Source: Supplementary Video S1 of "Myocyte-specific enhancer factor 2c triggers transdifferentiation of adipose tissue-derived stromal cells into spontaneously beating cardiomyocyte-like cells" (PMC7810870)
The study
The authors isolate the stromal vascular fraction, a mixed cell population, from the inguinal subcutaneous fat of adult C57BL/6J mice. They grow it as a primary culture and ask whether any cells acquire features of heart muscle, and which genes control this.

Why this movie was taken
It is part of the basic description of the culture over time, at an early stage (about day 12). As described for the primary culture, cells are unmodified and grown on uncoated plastic in minimal growth medium with serum and 2-mercaptoethanol, without inducing factors. Single phase-contrast view, with no fluorescent marker, so grey levels report only cell outline and optical thickness. No clock or scale bar is visible in the frames shown; frame interval and scale are not stated for this movie.

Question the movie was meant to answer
What cell shapes are present at this stage, and does any cell move or change shape during the recording, and if so which, where and with what pattern?

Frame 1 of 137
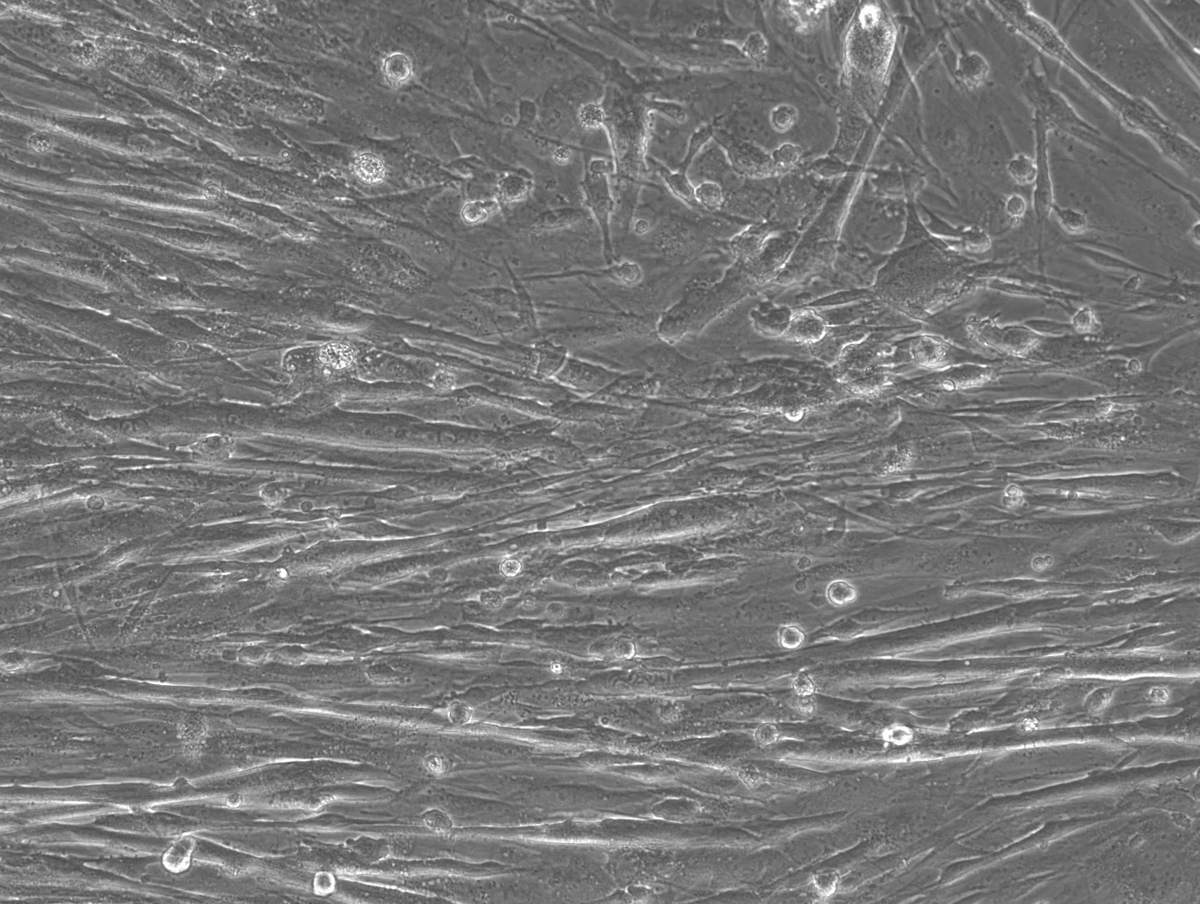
The stromal vascular fraction is what remains of fat once the mature adipocytes are removed: fibroblast-like stromal cells and preadipocytes, vessel-wall and endothelial cells, and immune cells. On plastic in serum, the adherent stromal cells usually proliferate and come to dominate, and when crowded they align with their neighbours because elongated cells that collide tend to turn parallel.

This culture has reached that crowded state. Long spindle-shaped cells, probably stromal or myofibroblast-like, run side by side in a nearly continuous sheet through the middle and lower field. In the upper part the order breaks down: broad flat cells, thin processes crossing at angles and clustered rounded cells share a looser patch. Scattered round, bright-edged cells sit on or between the spindles and could be loosely attached, dividing, dying or immune cells. A few are packed with refractile granules, perhaps lipid droplets or phagocytosed material. Shape alone cannot assign any of these identities.

The experiment asks whether any unmodified cell acquires heart-muscle behaviour. A beating cell would shorten and relax repeatedly, driven by calcium cycling onto its myofilaments, and would tug on attached neighbours; crawling would instead shift the cell progressively. A single still shows neither, and phase contrast cannot reveal sarcomere proteins, so contractility remains open.

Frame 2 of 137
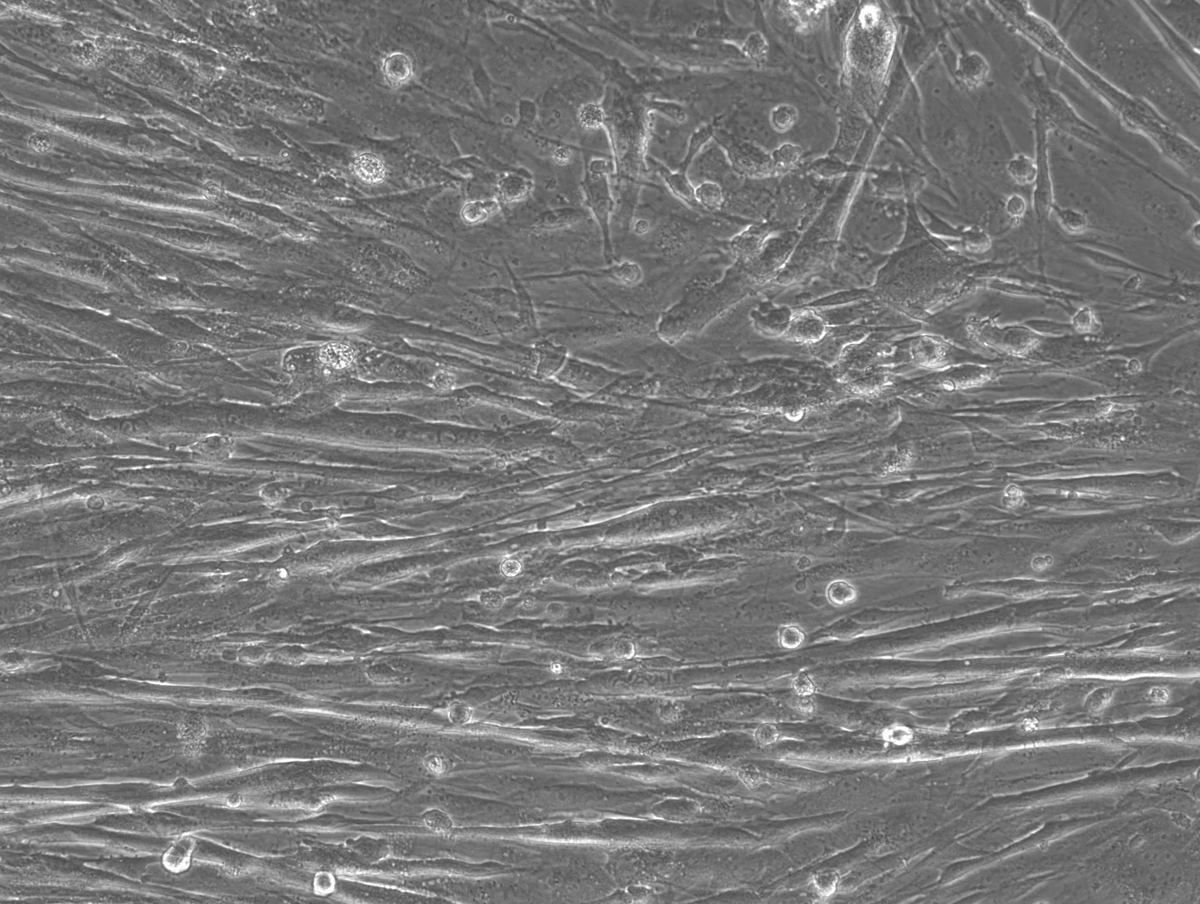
One long bundle in the middle of the sheet, built around a broad spindle with slender ends, may just be starting to shorten, while the rest of the culture holds still. Its borders shift by a fraction of their own thickness, and the rounded cell lying against it moves with them by an even smaller amount. Everywhere else the aligned spindles keep their outlines and spacing, and the granule-filled round cell near the sheet's edge keeps both its contour and its granule pattern.

A shift shared by a bundle and the cell resting on it fits the first pull of myosin on actin, but a single step cannot show whether it reverses. Elsewhere the quiet says little: a beating cell spends part of each cycle relaxed, with cytosolic calcium low and myosin largely disengaged, so two neighbouring frames could both fall in that rest phase. Crawling stromal cells typically advance only about a micrometre per minute or less, so they too would look fixed if the frames are closely spaced, and the interval is not stated.

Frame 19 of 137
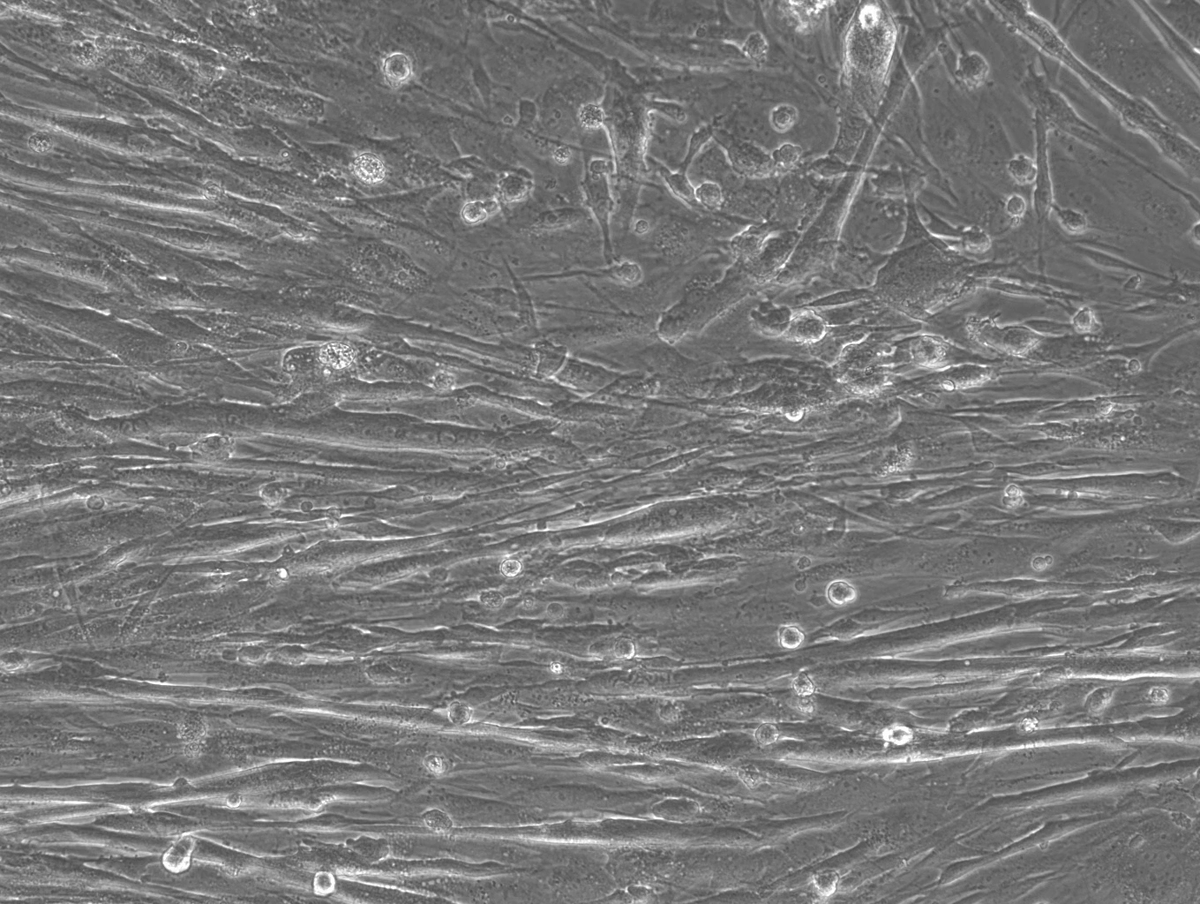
The bundle in the middle of the sheet beats: it shortens and relaxes three times across these seventeen frames, about one cycle every six. At each beat both slender ends draw toward the broad spindle between them and the bright upper border bows outward, then everything returns to the same lines. The shortening is only about half a percent of its length, and a rounded cell on the bundle rocks with each beat. Two ends converging and recovering together is what a contracting cell or chain of cells does; drift, focus change or compression would not repeat this pattern in one bundle only. Repeated rises in calcium acting on actomyosin are the likely motor, though calcium is not reported here.

A compact cell among the clustered rounded cells also gives one faint, brief jerk and recovers over several frames, perhaps a twitch. The aligned spindles away from the beating bundle keep their length and spacing, and the granule-filled round cell near the edge holds its pattern. Activity therefore belongs to a minority of cells, and no cell crawls, divides or spreads.

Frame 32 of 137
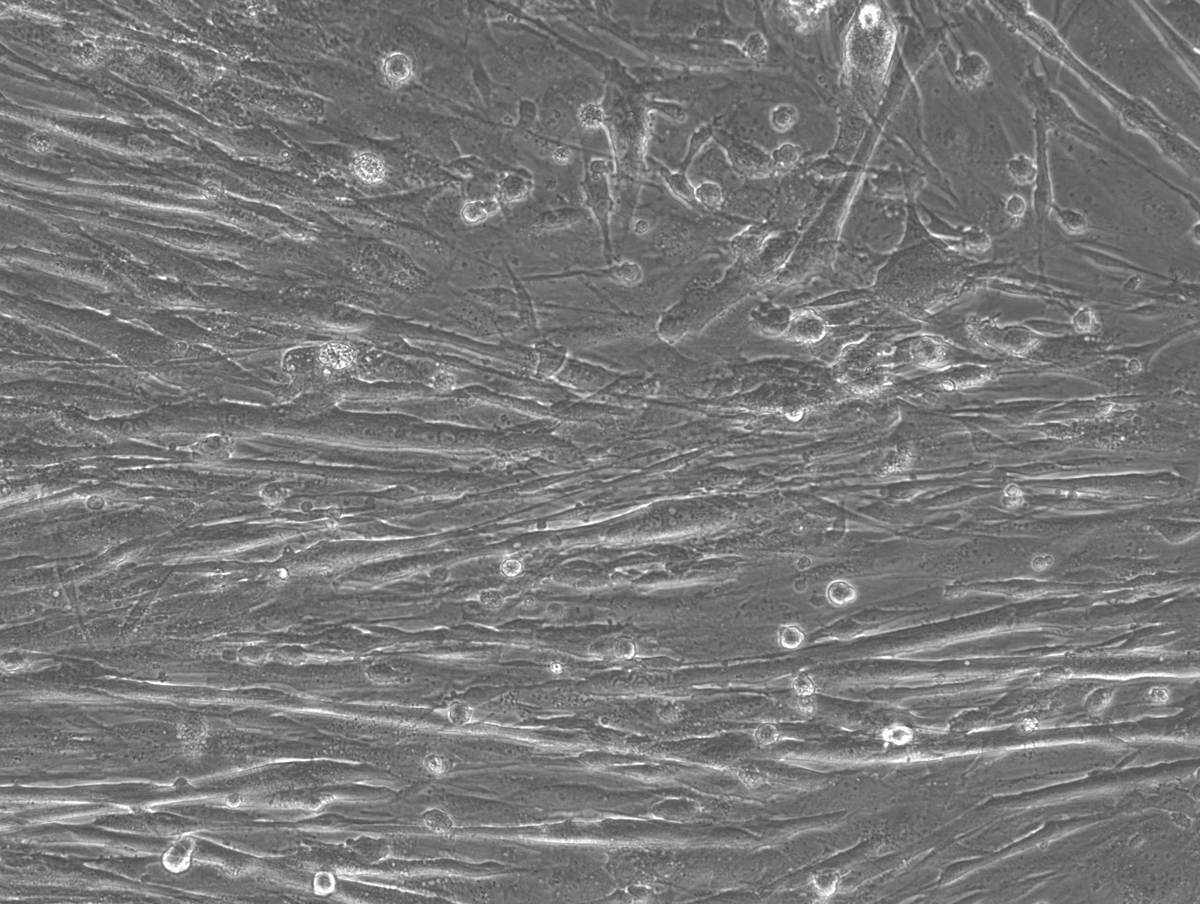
The middle bundle keeps beating: it completes two further cycles here and is drawn short again in this frame, still about five to six frames per beat. A steady interval with the same excursion each time suggests a self-timed trigger, as in a pacemaking muscle-like cell, rather than the irregular pulls of crawling stromal cells. What sets the timing cannot be seen; repeated spontaneous calcium release or membrane depolarisation could both do it.

The movement stays along that bundle. Parallel spindles a few cell widths away keep their borders and spacing, so the pull is mostly absorbed by adhesions close to where it is made. The granule-filled round cell beyond the sheet's edge keeps its granule arrangement. Motor proteins usually shuffle small vesicles and lipid droplets within seconds to minutes, so either its granules are packed and barely transported, as in a droplet-laden or dying cell, or little real time has passed. If the time is short, absence of crawling, spreading or division says nothing about whether these cells are motile.

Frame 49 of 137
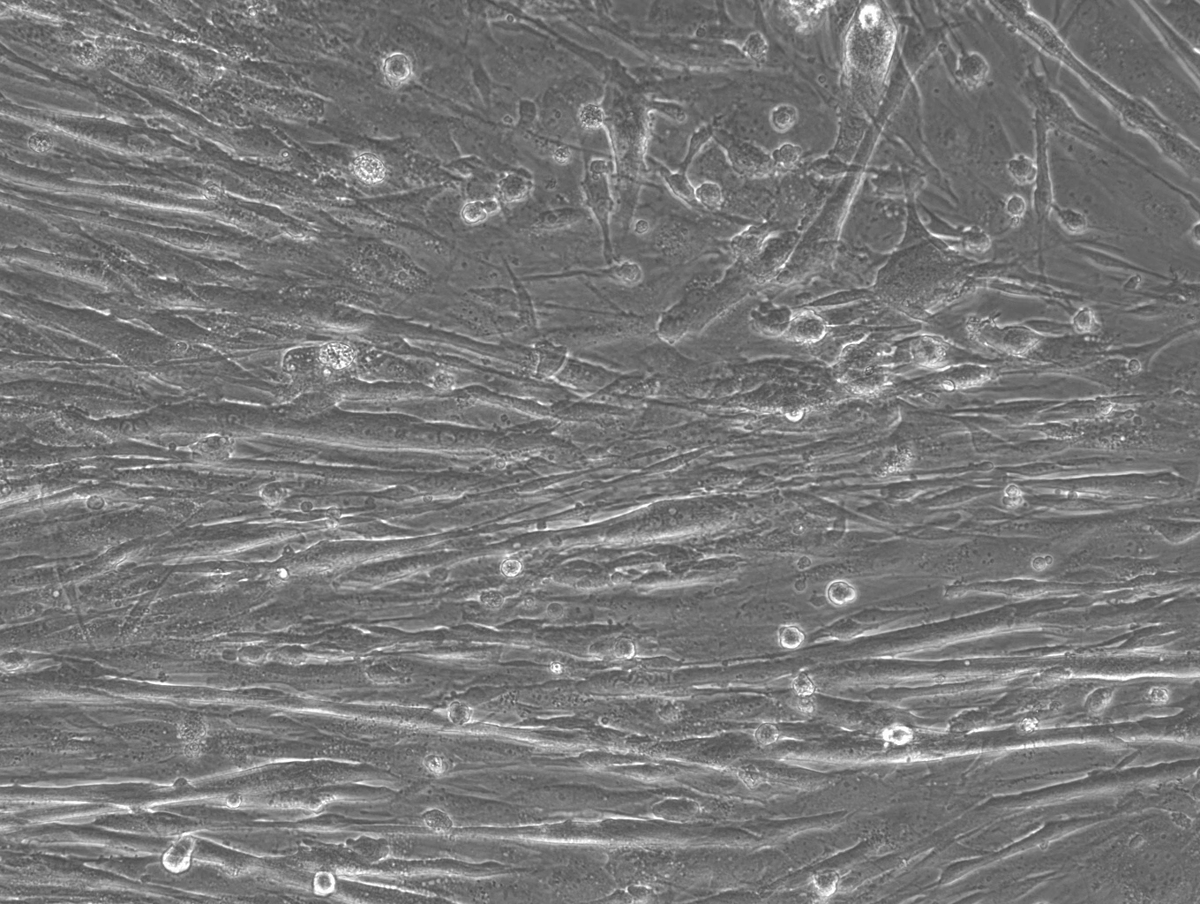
The middle bundle beats three more times in this interval at its previous pace, its two ends drawing toward the broad spindle and returning. The steadiness over repeated cycles fits a spontaneous rhythm and makes a chance tug by a migrating neighbour unlikely.

Other cells are active on different schedules. The compact cell among the clustered rounded cells jerks once more and settles within a few frames, a second twitch-like event that does not follow the bundle's rhythm. At the far lower corner of the sheet a slender spindle narrows abruptly by a barely visible amount and stays narrowed, and a bundle along the opposite part of the lower margin starts a very gradual shift of its borders. Fast onset with prolonged hold would fit sustained muscle-like or stromal actomyosin contraction, and gradual change would fit slow tension; both are near the limit of detection.

The blunt-ended broad cell in the looser patch neither advances nor retracts, and most spindles keep their outlines. Cells that touch can thus differ in whether and how fast they contract, which argues against one shared electrical rhythm across this field.

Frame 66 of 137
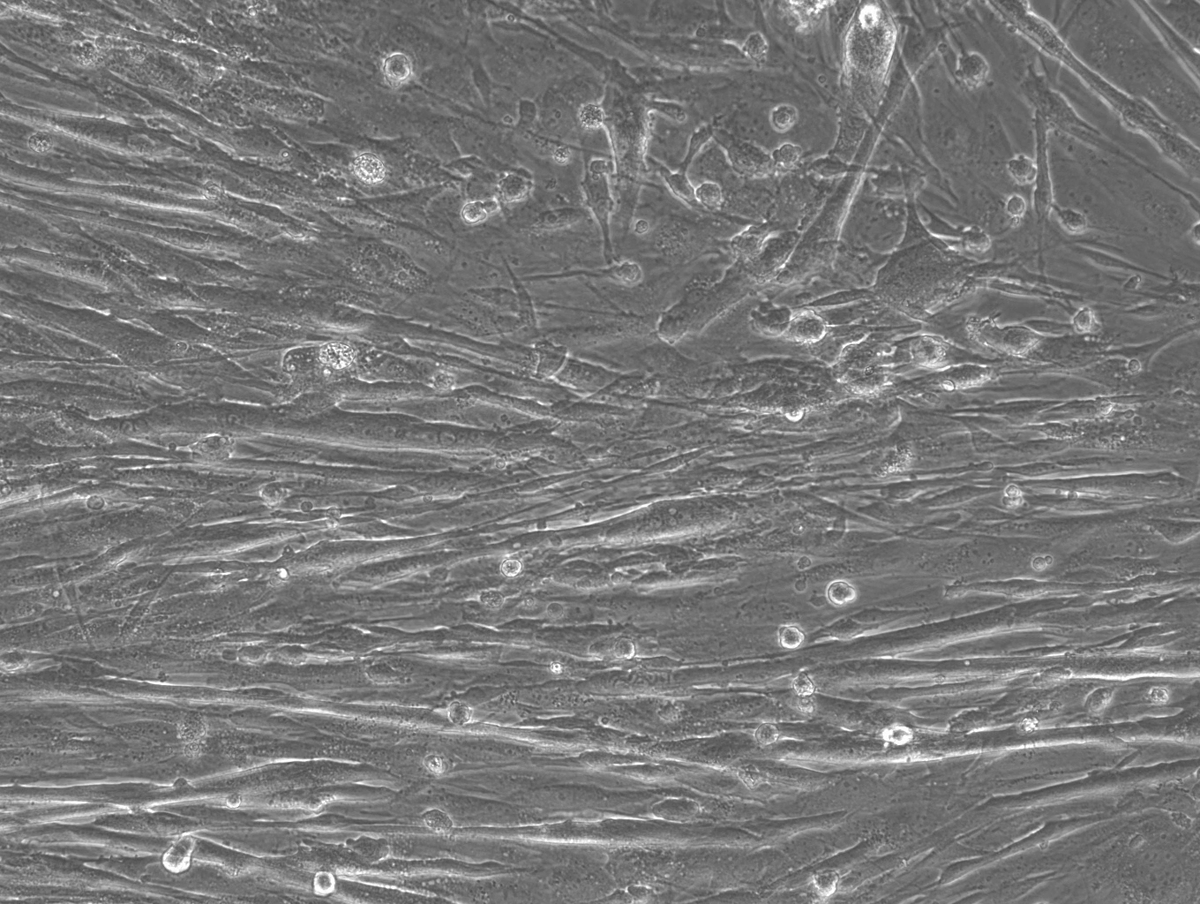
The middle bundle beats three more times and keeps its pace of about one cycle per six frames. Its excursion does not fade, so calcium handling and energy supply, whatever the cell type, support repeated contraction without visible fatigue. Because the bundle shortens and recovers along the same lines, its adhesions probably act as springs that store the pull and return it.

The slender spindle at the far lower corner now eases back toward its earlier outline over several frames, more slowly than it narrowed, which is the asymmetry expected when activation is quick and release is slow. The lower-margin bundle elsewhere continues its gradual shift with no oscillation. These two movements are slight and do not keep time with the beating bundle, so they are probably separate cells with their own tension.

The process-bearing cells at the sheet's upper edge and the round granular cells keep their positions and outlines. A large group of electrically coupled beating cells would probably pull its surroundings together, and no such field-wide displacement appears. Crawling cannot be judged while the real interval is unknown.

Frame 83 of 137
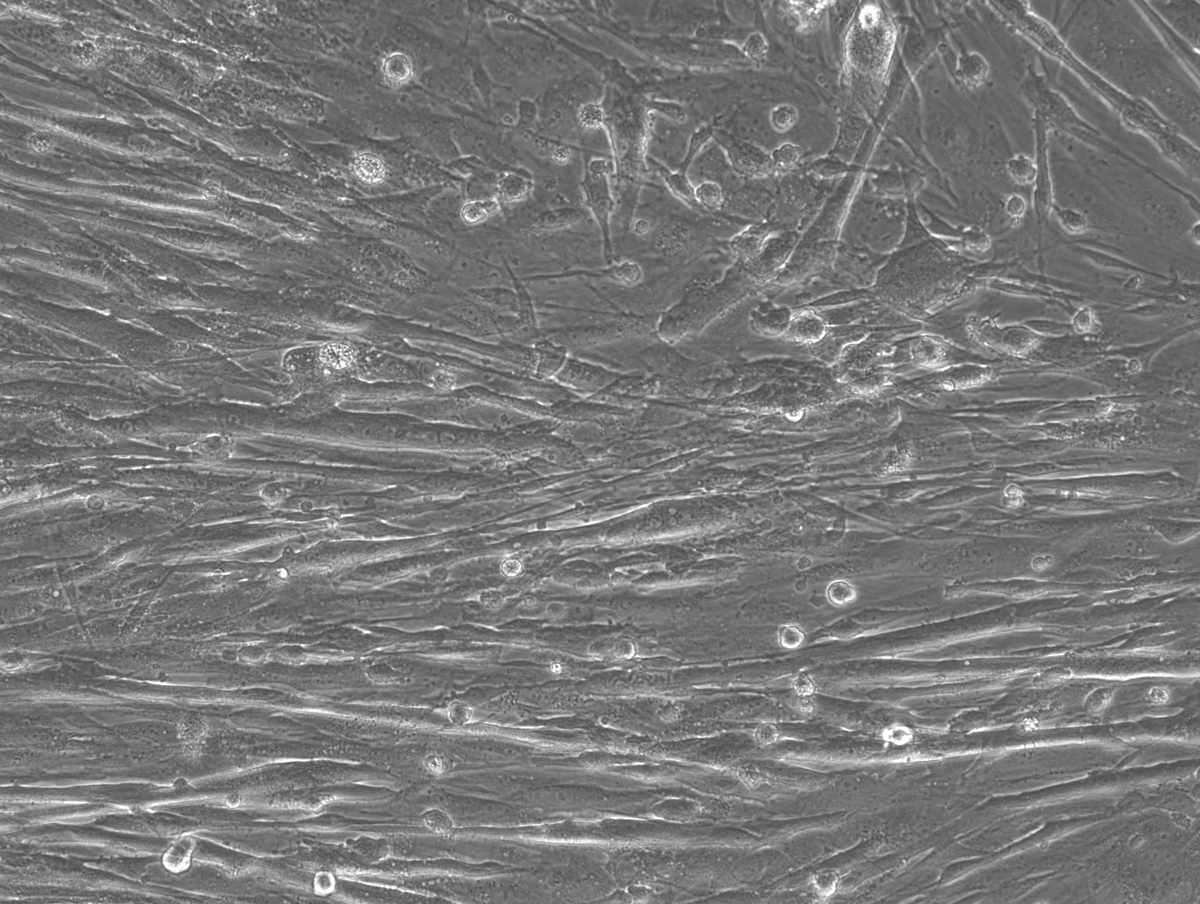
The middle bundle continues to beat, with three cycles in this interval, and is drawn short again in this frame. Each pull runs along the slender ends and reaches the rounded cell resting on it, but cells a short distance to either side do not follow. The beating unit is therefore one long cell or a few joined end to end; phase contrast cannot show whether membranes, gap junctions or fused cytoplasm join them.

At the sheet's upper edge two thin structures, probably narrow processes or cell borders, cross a bundle of aligned spindles and act as natural strain marks. Their spacing holds, so that bundle is not contracting visibly. The spindles beside the small granular cell at the sheet's margin are also still. Along the lower margin, the slowly shifting bundle reaches its greatest displacement, its two sides having drawn slightly together, which fits sustained actomyosin tension rather than a beat.

The quiet spindles may lack a muscle programme or carry one that is immature or silent, since neither calcium nor sarcomere proteins are reported here.

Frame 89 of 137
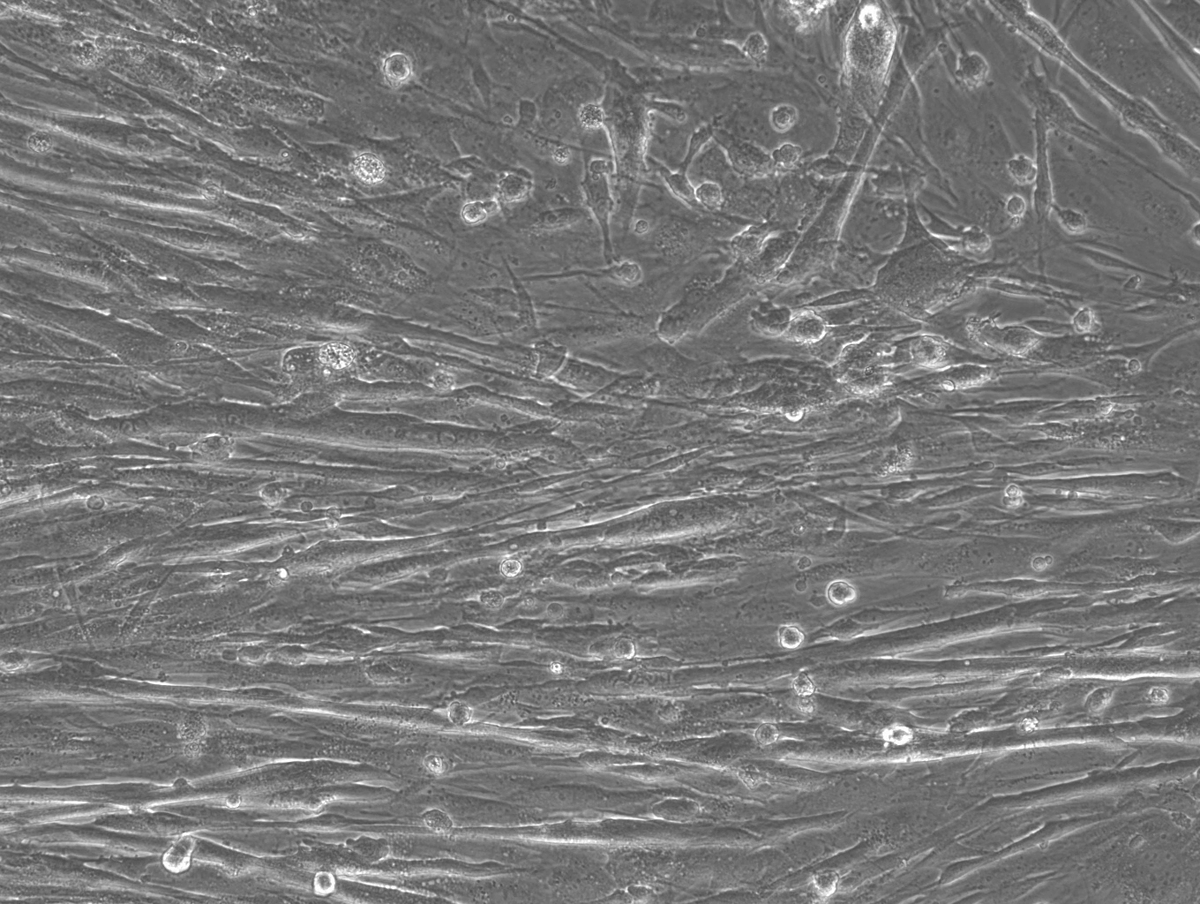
The bundle beside the small granular cell at the sheet's margin starts to contract. It was fixed until a frame ago; now the bright borders of two or three spindles shift and blur, about a third of the way into the movement, and the granular cell is carried a little way along the bundle toward the edge of the field. Softened borders fit a spindle thickening and sliding as myosin pulls on actin, because a border that moves or lifts during one exposure loses its sharp phase halo. The displacement extends beyond that bundle, to spindles lower in the sheet and toward the thin structures crossing them, so this is a tissue-scale pull rather than a blur confined to one border.

The sudden onset fits electrical or calcium triggering better than slow stromal remodelling, although neither is reported here. It is unlike the bundle in the middle of the sheet, which has just completed another small beat at its usual scale. The small granular cell is probably a passenger, since it moves with its surroundings and its outline holds.

